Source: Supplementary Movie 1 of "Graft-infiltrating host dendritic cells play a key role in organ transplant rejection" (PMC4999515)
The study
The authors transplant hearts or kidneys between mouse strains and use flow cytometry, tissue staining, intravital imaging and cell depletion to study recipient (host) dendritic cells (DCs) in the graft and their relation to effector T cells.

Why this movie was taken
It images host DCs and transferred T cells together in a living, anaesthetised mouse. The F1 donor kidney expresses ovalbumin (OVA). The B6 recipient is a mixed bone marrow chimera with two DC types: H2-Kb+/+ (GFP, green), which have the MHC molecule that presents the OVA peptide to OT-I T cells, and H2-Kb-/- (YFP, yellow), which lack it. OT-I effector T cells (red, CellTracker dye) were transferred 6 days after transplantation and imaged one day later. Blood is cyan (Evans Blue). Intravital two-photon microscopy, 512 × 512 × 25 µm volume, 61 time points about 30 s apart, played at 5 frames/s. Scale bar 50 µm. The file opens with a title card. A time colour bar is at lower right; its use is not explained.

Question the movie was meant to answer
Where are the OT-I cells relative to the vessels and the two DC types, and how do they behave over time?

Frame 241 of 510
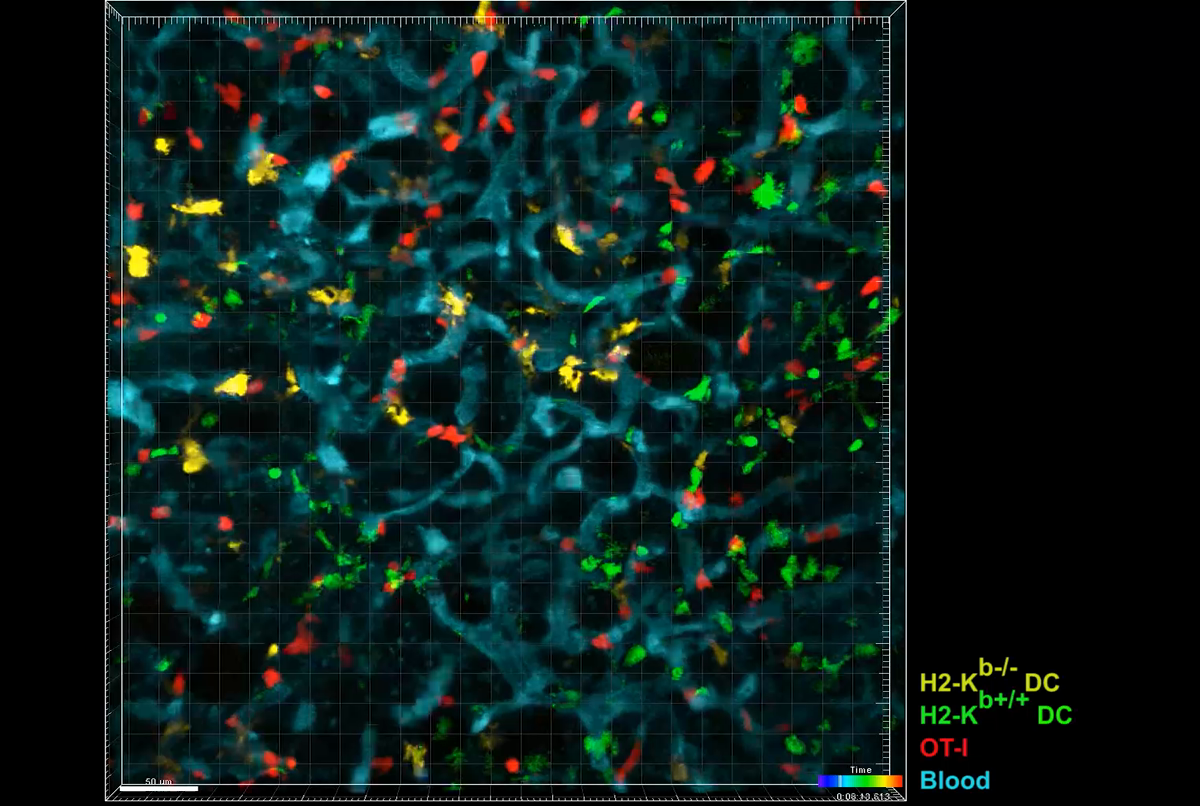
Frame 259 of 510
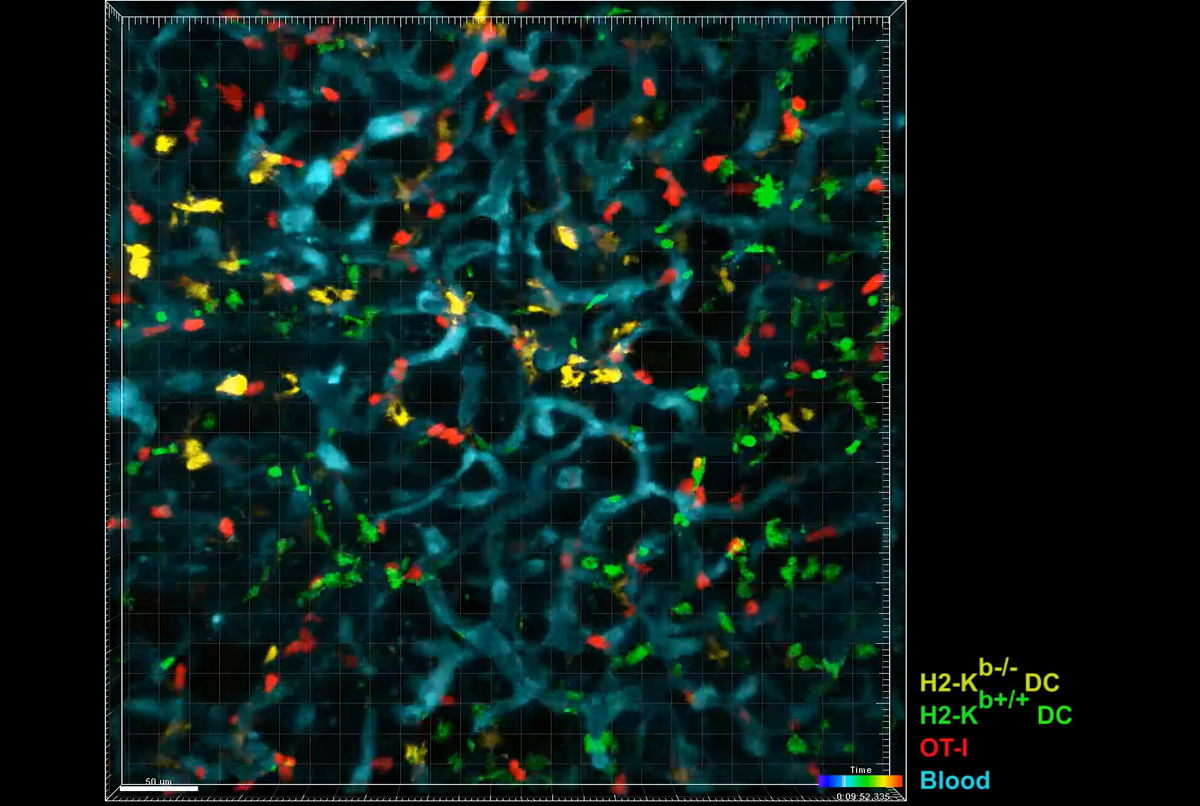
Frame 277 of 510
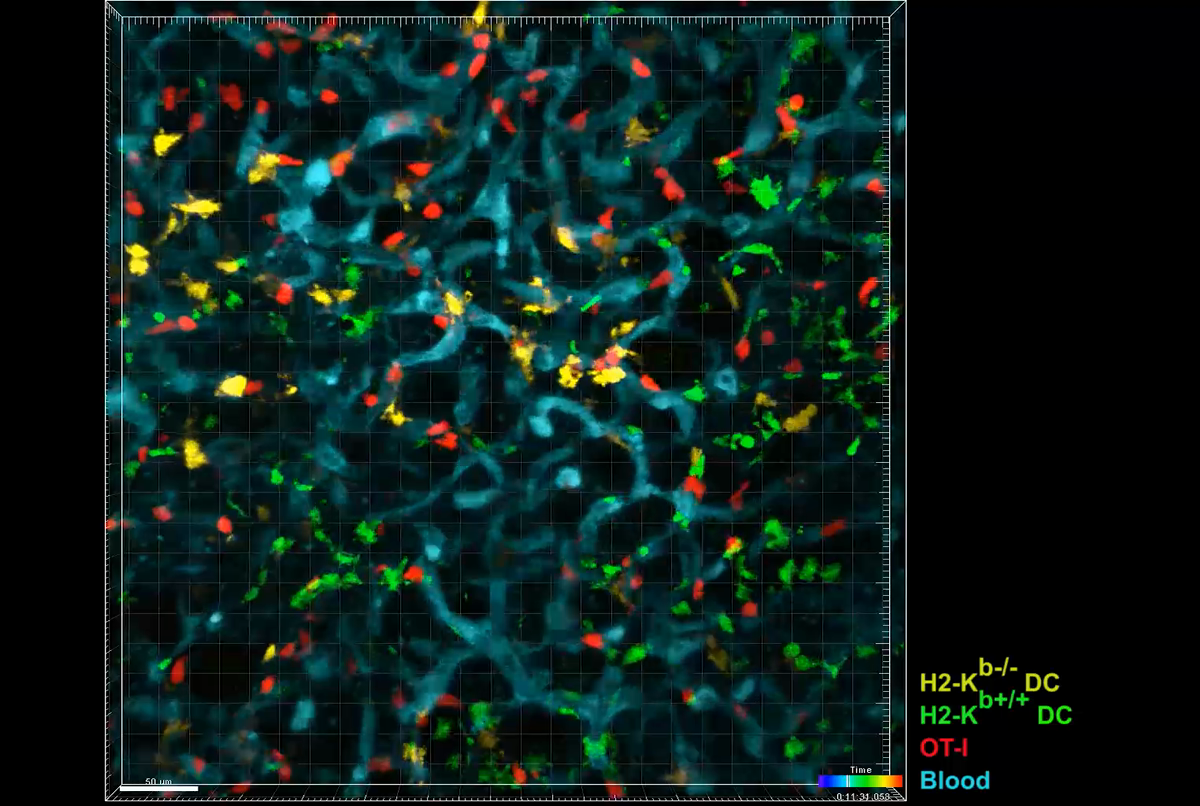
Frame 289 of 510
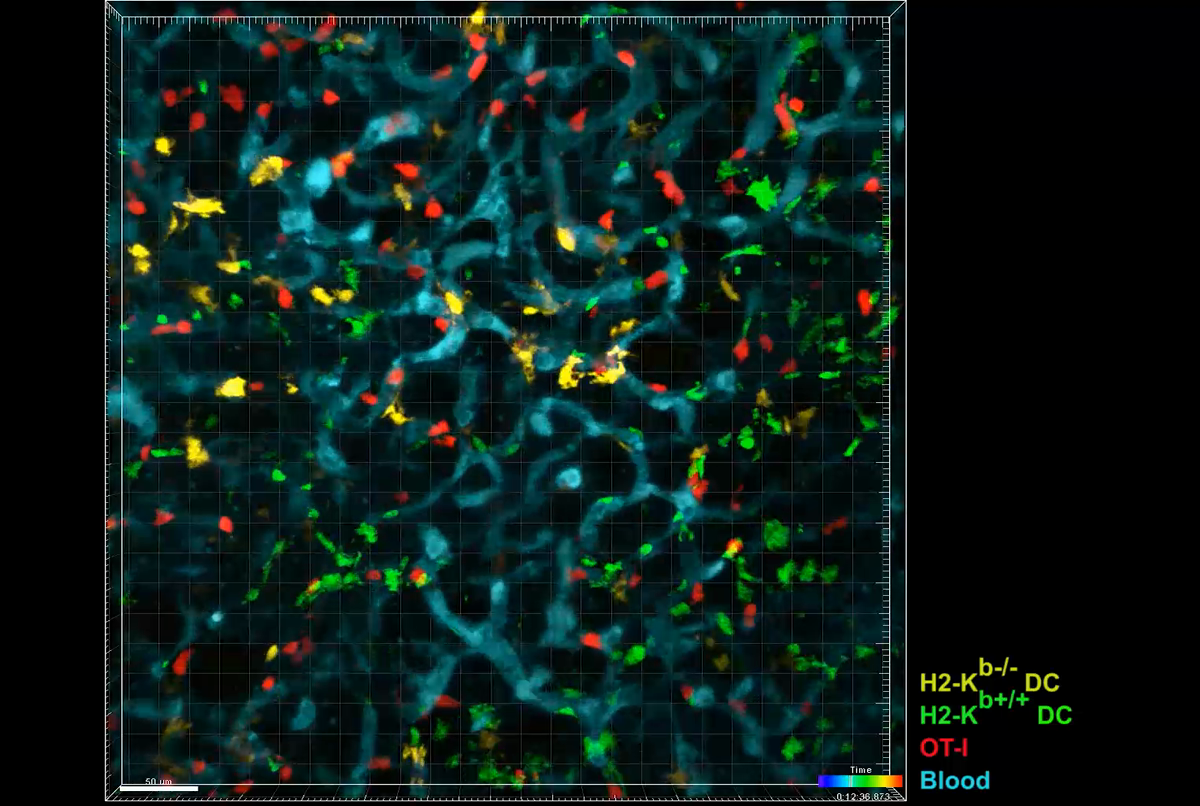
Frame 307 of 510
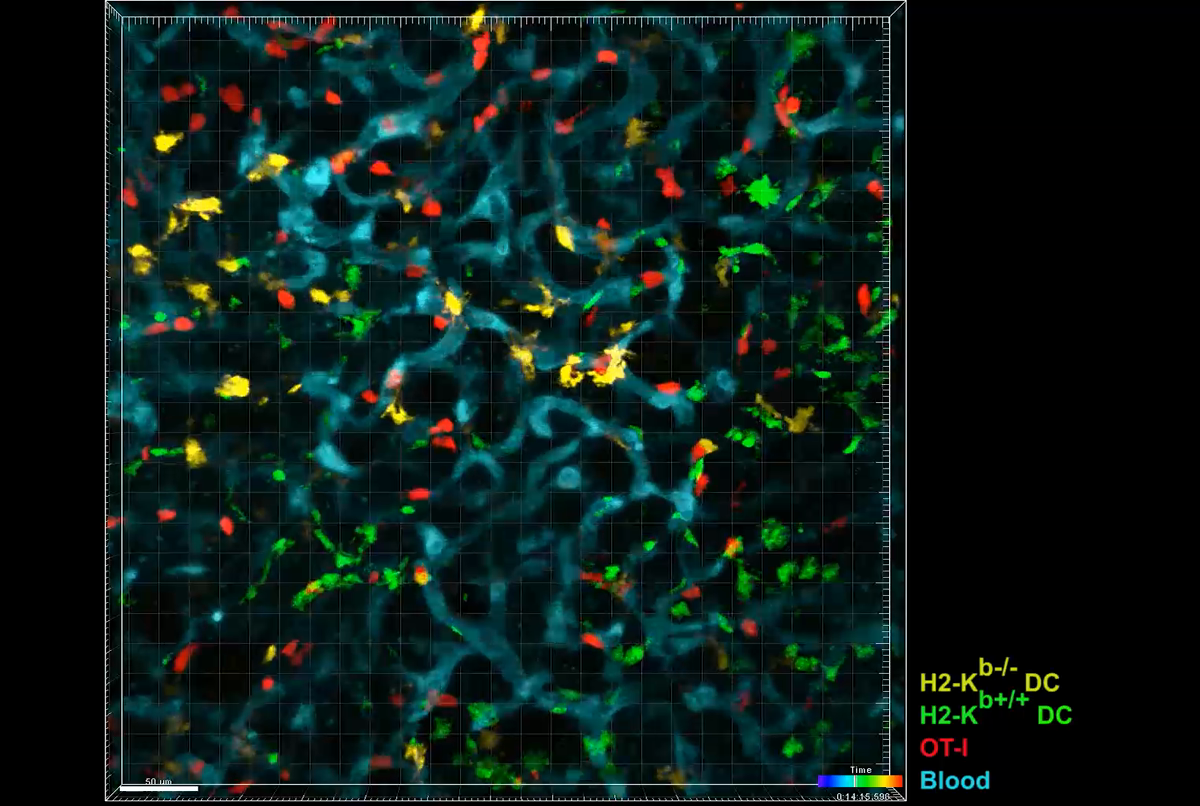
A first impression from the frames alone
An H2-Kb-deficient DC appears to lose most of its body while a rounded OT-I cell stays pressed against it for over 20 minutes. Seen: early on (frames 153-277) this YFP DC is a bright star-shaped body on a capillary junction. A compact OT-I cell becomes clear just beneath it around frames 233-259 and hardly moves to the end, which is among the longest stationary holds in the movie. A second, dimmer OT-I profile lies on the vessel just above from about frame 331. Over the same period the DC's bright body thins to strands along the capillary. A compact YFP DC beside the curved vessel to the upper right keeps its body much longer, although it also fades late. Established: effector CD8 T cells can kill antigen-bearing DCs, and recipient DCs can acquire donor MHC. Inference: the DC may be cross-dressed with donor H2-Kb-OVA and be attacked, or it may be flattening along the vessel. Depth drift is a strong alternative.

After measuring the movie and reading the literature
Fading dendritic cell probably drifted out of view
A dendritic cell in a transplanted mouse kidney fades while a T cell sits beside it, but 10 of 11 comparable yellow cells with little T-cell contact fade too, so the likeliest cause is tissue shifting out of the imaged slab, although the movie cannot show depth.

In this transplanted kidney a host dendritic cell lacking H2-Kb (yellow) sits on a capillary junction with a red OT-I effector T cell beside it. The first reader saw it fade and asked whether the T cell, seeing donor H2-Kb-OVA on a cross-dressed cell, attacked it.

What is seen: the yellow area is roughly steady until about frame 370, then falls to 22 px by 490. The T cell appears at about frame 223-226 and holds within about 3 µm for about 25 min. So the fade starts over a hundred frames after the T cell appears. The T cell follows the capillary more steadily than the dendritic cell, lying within 4 px of it in only 7% of time points and within 8 px in 44%.

The cause is not seen. The movie is a projection, with no depth or death readout. The test that can be run is the reader's own refuter: do uncontacted cells fade too? Among 15 other yellow cells bright at the start, 10 of 11 with little OT-I contact ended at 31% of maximum or less, against 1 of 4 with more. One uncontacted cell about 90 µm away fades on nearly the same schedule. Across the field, vessel correlation with the first frame falls to 0.43 without sideways shift, and yellow and green objects enter and leave. The authors corrected drift on vessels in a 25 µm stack, which cannot restore tissue outside the slab (inference).

Several measurements go against a simple drift story. The junction capillary stays in view, and its surroundings change no more than those of most retained cells. The target loses 84% of its signal in one step, when all yellow area falls 21%. Yellow cells with contact are also bigger, so contact cannot be called protective. In 30 green cells, contact shows no link with retention, and contacted ones are lost slightly more often (7/8 against 16/22).

I put axial displacement at about 75%, flattening or withdrawal along the capillary at about 17%, and bleaching or display at about 4%. Killing is at about 4%: possible in principle, since OT-I cells can delete antigen-loaded dendritic cells in lymph nodes, but not favoured here.

The stable contact is not new. Fig. 4e includes contacts of up to about 33 min with H2-Kb-deficient cells, and the Discussion and a reviewer exchange about this movie already raise cross-dressing. Movie 2 shows one green cell surviving about 32 min of contact and cannot test the claim. The raw z-stacks would settle it.

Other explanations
A. DC flattens, crawls or withdraws along the capillary (about 17%, and may add to drift). For: strand-like remnant along a vessel that stays visible; local vessel turnover not unusual. Against: summed signal drops to 6%, and DCs without contact fade on a similar schedule. Not testable without z.
B. OT-I kills or strips a cross-dressed DC (about 4%). For: CTL can kill antigen-loaded DCs; recipient DCs can acquire donor MHC; the target's abrupt last drop exceeds the field's; the GFP cohort has slightly greater loss with contact. Against: 10 of 11 low-contact YFP DCs also lost most signal, 3 of 4 high-contact ones did not; contact is marginal; no blebs or fragments seen in the frames viewed. No death or calcium reporter, so untested directly.
C. Bleaching or display change (about 4%). For: late decline in YFP, GFP and OT-I area. Against: YFP area rises from 4.6k to about 10k px and bright DCs still appear late.

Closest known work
Nearest opened: PMC4999515 (source, passages). Same: stable OT-I contacts with H2-Kb-/- DCs and the cross-dressing idea. Differs: no DC fading or killing described.
PMC3359309 (passages opened): OT-I CTL deplete peptide-loaded DCs in lymph nodes by flow cytometry, citing live imaging of CTL-induced DC apoptosis (Guarda 2007, not opened). Shows killing is possible; not in a graft.
PMC5213774 (passages opened): recipient DCs acquire donor MHC-I:peptide from skin grafts; text cites transfer in kidney at day 8. Supports cross-dressing only.
PMC7187339 (passages opened): motion in multiphoton imaging, including axial, can mislead as biology; the same kind of artefact.
PMC7318612 (abstract only): z-motion correction.
A later paper on cross-dressed DCs in kidney and islet grafts is recalled but was not found: a lead only.
Left as new: nothing established.

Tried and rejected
Contact scored against fixed watershed regions gave 100% for the target; replaced by each DC's footprint at that time. My first count included the target among its own comparison cells; recounted without it. Reading contact as protective: dropped, because size is an equal predictor and the GFP cohort shows no such link. Attributing the last drop to global dimming: dropped, since the target fell 84% against 21% for all YFP. Lateral drift: at most 2 px per 5 steps. Uniform bleaching: rejected. Literature search for the cross-dressing follow-up found nothing relevant.

